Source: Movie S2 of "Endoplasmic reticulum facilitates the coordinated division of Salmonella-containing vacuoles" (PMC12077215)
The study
The authors infect cultured mammalian cells with Salmonella Typhimurium, which lives inside a membrane-bound compartment, the Salmonella-containing vacuole (SCV). They ask how the host endoplasmic reticulum (ER) and a bacterial effector protein relate to the behaviour of these vacuoles and the bacteria in them.

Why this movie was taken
It is the live-imaging example in RAW 264.7 mouse macrophages, a second cell type alongside an epithelial line. The bacteria are wild type. Red is the ER, most likely the marker RFP-KDEL, which is the one named for the study's live imaging; green is the bacteria, most likely carrying a GFP plasmid (colours are not spelled out for this movie). The vacuole membrane does not appear to be labelled. Single panel, confocal live imaging, 8 frames; the printed clock runs from 0 to about 20 min 18 s, so roughly 2.9 min per frame if evenly spaced. The time after infection is not stated. Scale bar 5 µm.

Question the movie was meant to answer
Where does the ER signal lie relative to the bacteria, and how do the two change over time?

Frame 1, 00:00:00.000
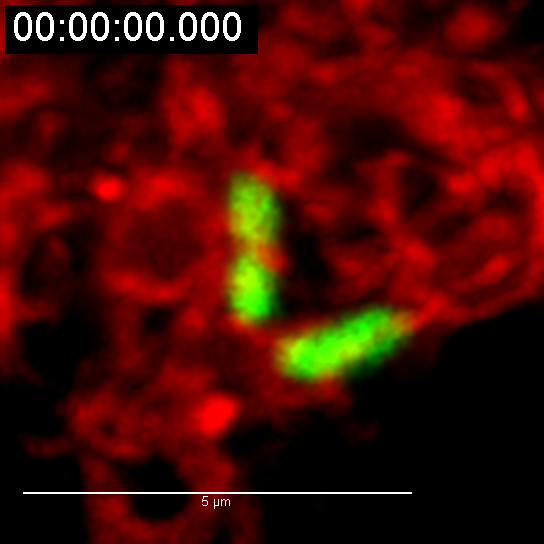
A RAW 264.7 macrophage is hosting Salmonella within its ER network. The ER marker, probably RFP-KDEL in the lumen, fills a dense mesh of tubules and sheets, while GFP probably fills the bacterial cytoplasm. Between them should lie the SCV membrane, which is unlabelled, so vacuole shape must be inferred. Wild-type Salmonella normally uses secreted effectors to remodel this vacuole, and as the bacteria multiply, SCVs often divide with them, keeping roughly one bacterium per compartment. In other work, ER tubules mark where endosomes and mitochondria undergo fission; the movie can test whether ER takes up a comparable position around bacteria.

Two bacterial bodies, each about 2 µm long, are present. The upper one narrows at its middle into two lobes of about 1 µm, consistent with late division or two daughters just separated, and ER signal sits in the notch, mainly on one flank. The lower rod, beside an ER-free region that may lie outside the cell, shows no clear waist, and ER borders its ends and parts of its sides. ER contact is therefore uneven: an ER-poor pocket adjoins the upper pair. At this resolution, overlap shows proximity, not membrane contact, and one frame cannot show whether ER arrived before or after the constriction.

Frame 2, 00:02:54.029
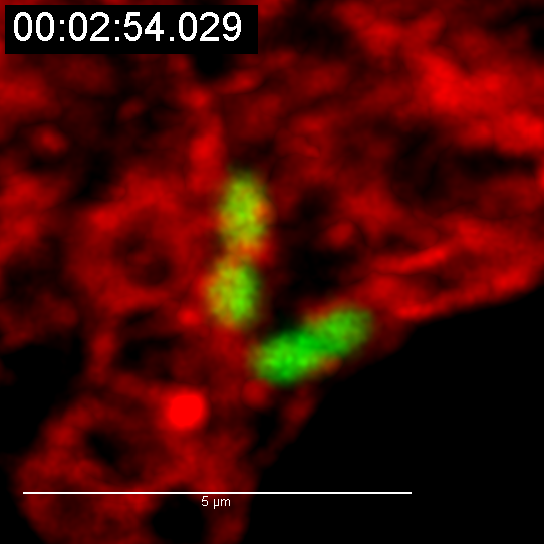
The ER stays with the upper pair's constriction while much of the surrounding network rearranges. ER signal that lay mainly on one flank of the notch now spans most of the gap between the two lobes. In the same interval the GFP at the waist drops from about 60% to about 40% of its level in the lobes, so the daughters' cytoplasms look more separate, as they would if the division septum were closing. The lobe centres stay about 1.0 µm apart, only slightly out of line. The ER has therefore extended across a constriction that was already present and may have been deepening; a shift in focus could produce both changes, since all bacterial GFP is dimmer here.

The lower rod now shows a shallow waist near its middle, with ER patches on both flanks, while the ER strand that met its outer tip no longer clearly does. This could be an early division site with ER gathering there, but tilt or a focus change could mimic it, and waist and ER appear in the same interval, so their order is unresolved.

The rod and a bright ER body nearby both moved about 0.4 µm the same way, suggesting shared movement of the cell region or stage drift rather than bacterial motility.

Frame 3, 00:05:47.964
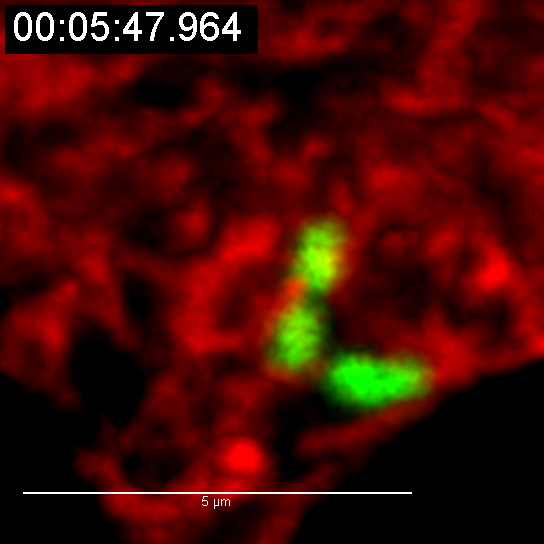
The ER remains at the upper pair's constriction, but its arrangement there is changing. The signal that spanned most of the gap is now a compact patch on the flank away from the ER-poor pocket, while faint GFP bridges the other side. The ER therefore does not form a stable barrier here, although a shift in focus could also change which strand is visible. The lobes stay about 1.0 µm apart centre to centre, so separation has not progressed; whether they share one vacuole is unresolved.

The lower rod has rotated and looks shorter and brighter. Its two-sided waist is now a slight, one-sided taper, and the paired ER patches are gone. This weakens the earlier reading of an early division site and favours tilt. ER now abuts its outer tip, and a strand runs between it and the cell edge, supporting an intracellular position.

Both bacterial bodies, the bright ER body and the cell edge moved roughly 1 µm together, again pointing to cell movement or stage drift.

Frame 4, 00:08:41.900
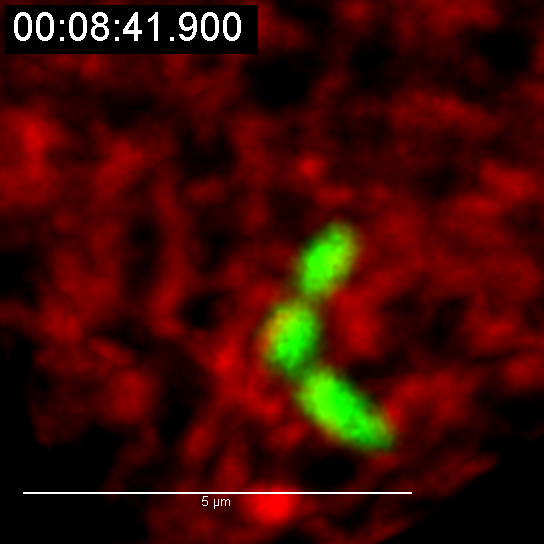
The ER is rearranging around bacteria that remain close together. The compact ER patch in the upper pair's notch is gone, leaving no distinct ER peak across the waist. Some ER signal now overlaps the shoulder of the lower lobe, and a broader ER mass occupies part of the formerly ER-poor pocket on the other flank. ER therefore stays nearby but is redistributed within minutes, and faint GFP still joins the lobes. Their centres remain about 1.0 µm apart, so ER proximity has not yet been accompanied by separation.

The lower rod has swung by roughly 40° and its inner end now nearly touches the pair, with little ER between them. It shows no waist, further weakening the early-division reading. The cell margin and bright ER body shifted outward, the latter by about 0.7 µm, while the pair barely moved, so common drift no longer explains everything; local cytoplasmic movement or vacuole transport probably contributes. ER now lies beyond the rod too, strengthening its intracellular placement. The bacteria look brighter, so a focus change may account for some of the altered overlap.

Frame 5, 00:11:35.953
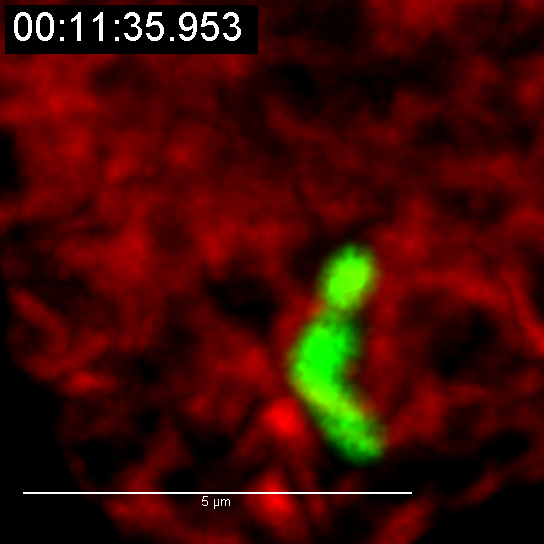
The ER is closing a loop around one daughter while the neighbouring rod packs against it. An ER strand lines the outer flank of the pair's notch, another runs down the opposite side, and a third crosses the inner part of the rod just beyond the bend, so the lower lobe sits in an ER-poor pocket with ER around most of its edge. The pocket is wider than the lobe, so this need not be a wrapping of the vacuole, and what fills the rest is unlabelled. A very bright ER patch abuts the outer side of the bend, where the crossing strand begins. A second lies near the earlier bright body's position, so that body is a less secure drift reference than I assumed.

The rod's inner end merges with the lobe, and the dark boundary between them is gone. The pair and the ER around it both moved about 0.4 µm in the rod's direction, whereas the rod's dimmer, thinner outer tip moved only about 0.2 µm. Local cytoplasm probably carried the pair toward a rod that tilted or slid partly over the lobe, since bacterial fusion is implausible. Whether their vacuoles have met or fused cannot be told without a membrane marker.

The upper pair still shows its constriction, with lobes about 1.0 µm apart, so nearly 12 minutes have brought no measurable separation. The ER keeps changing its place around the pair and forms no fixed collar at the waist.

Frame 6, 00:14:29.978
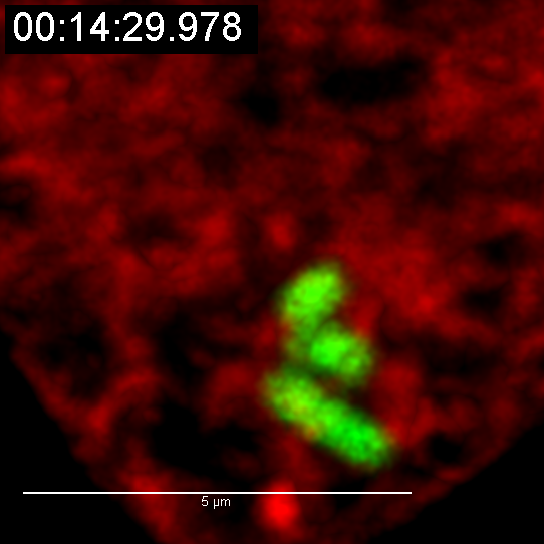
The bacteria are now swinging apart, so the packing was temporary. The lower rod has come away from the neighbouring lobe and lies flat again at nearly 2 µm, with a dark gap and only faint ER between them. This confirms that the earlier merging was overlap or tilt.

The upper pair has also folded. Its lobes now point in clearly different directions, with a thin dark line between them and centres about 0.8 µm apart. A single rigid rod would not bend that sharply, so they are probably two daughters, still touching and pivoting. Faint GFP beside the lower lobe may be an out-of-focus part of it or another cell. The shorter spacing may reflect tilt, but it is still not separation.

The ER loop seen around the lower lobe is no longer distinct. An ER wedge reaches the mouth of the notch on the formerly ER-poor side and other ER lies on the opposite flank, but at the constriction itself the marker is weaker than in most of the cell. ER also overlaps the rod's inner half and flank. The daughters therefore fold without a visible ER strand between them, and vacuole division remains unseen.

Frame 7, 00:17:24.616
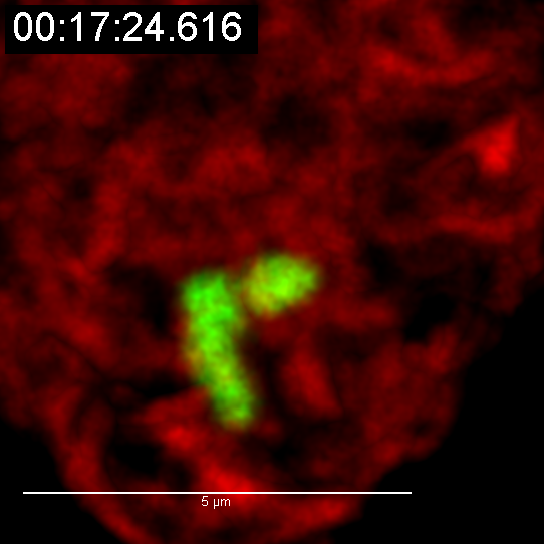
The bacterial group has been rearranged more in these three minutes than before, and individual identities are lost. Three profiles have become two: a gently bent body about 2 µm long and a shorter, oval one about 0.9 µm long, the size of a single daughter. The long body may be the earlier lower rod, turned by about 45°, with one daughter hidden, overlapping its broader end or out of focus; it is slightly longer than the rod was when flat. Alternatively, the pair has lined up end to end and the rod is tipped toward the viewer. The narrow gap between the profiles therefore cannot be called completed separation of the daughters.

The cell margins, nearby ER and bacteria have all shifted roughly 1 µm the same way, so cell movement or drift, plus a focus change, probably contributes.

ER now fills the gap between the two profiles, where its signal is among the strongest in the cell while GFP drops to less than half. The same patch overlaps the near side of the short body, and ER also follows one flank of the long body, while an ER-poor strip follows the other. This is the clearest ER placement between two bacterial bodies since the first minutes. It is still proximity in projection: the patch spreads over the body as well as the gap, and without a vacuole marker neither a complete partition nor fission can be judged.

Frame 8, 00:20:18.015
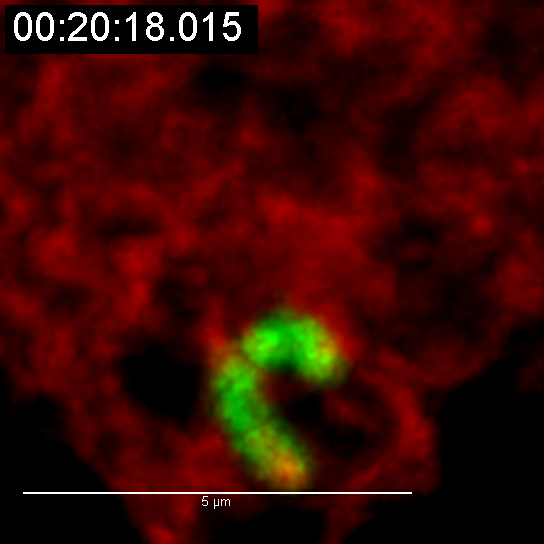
The bacteria end the movie as a linked, curved chain that has moved toward the cell edge, still not dispersed. The group travelled about 0.9 µm edgeward, whereas the nearby ER shifted only about 0.4 µm and mostly sideways, and the nearest visible edge drew inward. Shared drift therefore does not account for this step; vacuole transport, local cytoplasmic flow or a changing cell shape probably does.

The shorter body has opened into an arch of two lobes, about 0.6 µm apart with a dim seam between them, resembling the folded pair seen at 14:29. This favours my first reading of the last frame: the long body was the lower rod, and one daughter was hidden or tipped. Identities remain inferred, however, and a faint discontinuity in the long body leaves the alternative open.

ER now borders the junction between rod and arch at moderate strength, flanks the outer lobe, and overlaps the rod's far tip. Little ER lies at the arch's seam or in its inner notch, which faces an ER-poor pocket. ER thus stays nearby without holding one site. Across 20 minutes, neither lasting bacterial separation nor vacuole fission is demonstrated, so the movie supports dynamic proximity and does not demonstrate an ER cutting action.

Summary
A RAW 264.7 macrophage houses Salmonella in vacuoles embedded in its ER, a network that remodels over minutes. Vacuoles can divide with their bacteria, so that most hold one or two (PMC12492975), and in other work ER marks where endosomes and mitochondria undergo fission (PMC11245118). Here the vacuole membrane is unlabelled, so only ER and bacteria can be followed. At 0:00 a constricted pair, probably daughters or a late-dividing cell, lies near a separate rod. ER signal sits in the pair's notch and spans it at 2:54, as GFP at the waist falls from about 60% to 40% of the lobe level. The ER then shifts to one flank, spreads out, and at 11:36 loops around most of the lower lobe. The rod swings inward by 8:42, overlaps the pair at 11:36 and comes away at 14:30, when the pair folds sharply. At 17:25 identities are lost, but strong ER lies between the two visible bodies. By 20:18 the bacteria form a curved chain, probably the rod joined to the folded pair, about 0.9 µm nearer the cell edge. Shared cell movement or drift explains some steps, but not those at 8:42 and 20:18. No lasting dispersal or vacuole fission is demonstrated.

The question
Partly answered. The ER lies close beside the bacteria throughout, but its coverage is uneven and changes between frames. It is strongest at the constriction at 0:00 and 2:54 and between the two bodies at 17:25, above roughly 90% of the cell's ER signal. At 5:48 and 11:36 it is on one flank, and at 8:42 and 14:30 no ER peak lies in the waist. Around the bacteria as a whole, ER is about as strong as elsewhere in the cell, so proximity alone is expected in so dense a network. The lobes stay about 1.0 µm apart to 11:36 and then fold closer. By contrast, in the study's other example, presumably the epithelial line, a single 3 µm body becomes two, separated by a clear gap within about 7 minutes. Here the constriction already existed at 0:00, and the movie does not show that ER contact causes separation. Three-minute sampling, focus changes and an unlabelled vacuole leave contact, order of events and fission unresolved. One wild-type example cannot test the effector's role.

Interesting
1. The pair hinges without dispersing (14:30, probably 20:18). The daughters may remain joined at their poles or be confined in one vacuole. Folding is fairly secure, its cause is not. A bacterial membrane or FtsZ marker with LAMP1, in fast z-stacks, would separate these.

2. An ER-poor pocket adjoins the bacteria at 0:00, holds the lower lobe inside an ER loop at 11:36, and lies inside the curved chain at 20:18. It could be vacuole lumen, another organelle or ER-free cytoplasm; I cannot show it is the same pocket. Confidence is low. LAMP1 with a preloaded fluid-phase dextran, or correlative electron microscopy, would identify it.

3. Compact, very bright ER-marker bodies lie near the bacteria in every frame to 14:30, one of them probably the same body from 0:00 to 8:42. They may be dense ER, or marker delivered to lysosomes by ER-phagy, because many red fluorescent proteins survive acid. Their presence is clear, but their identity and link to infection are not. LysoTracker, LC3 and an ER-phagy reporter, compared with uninfected cells, would test this.

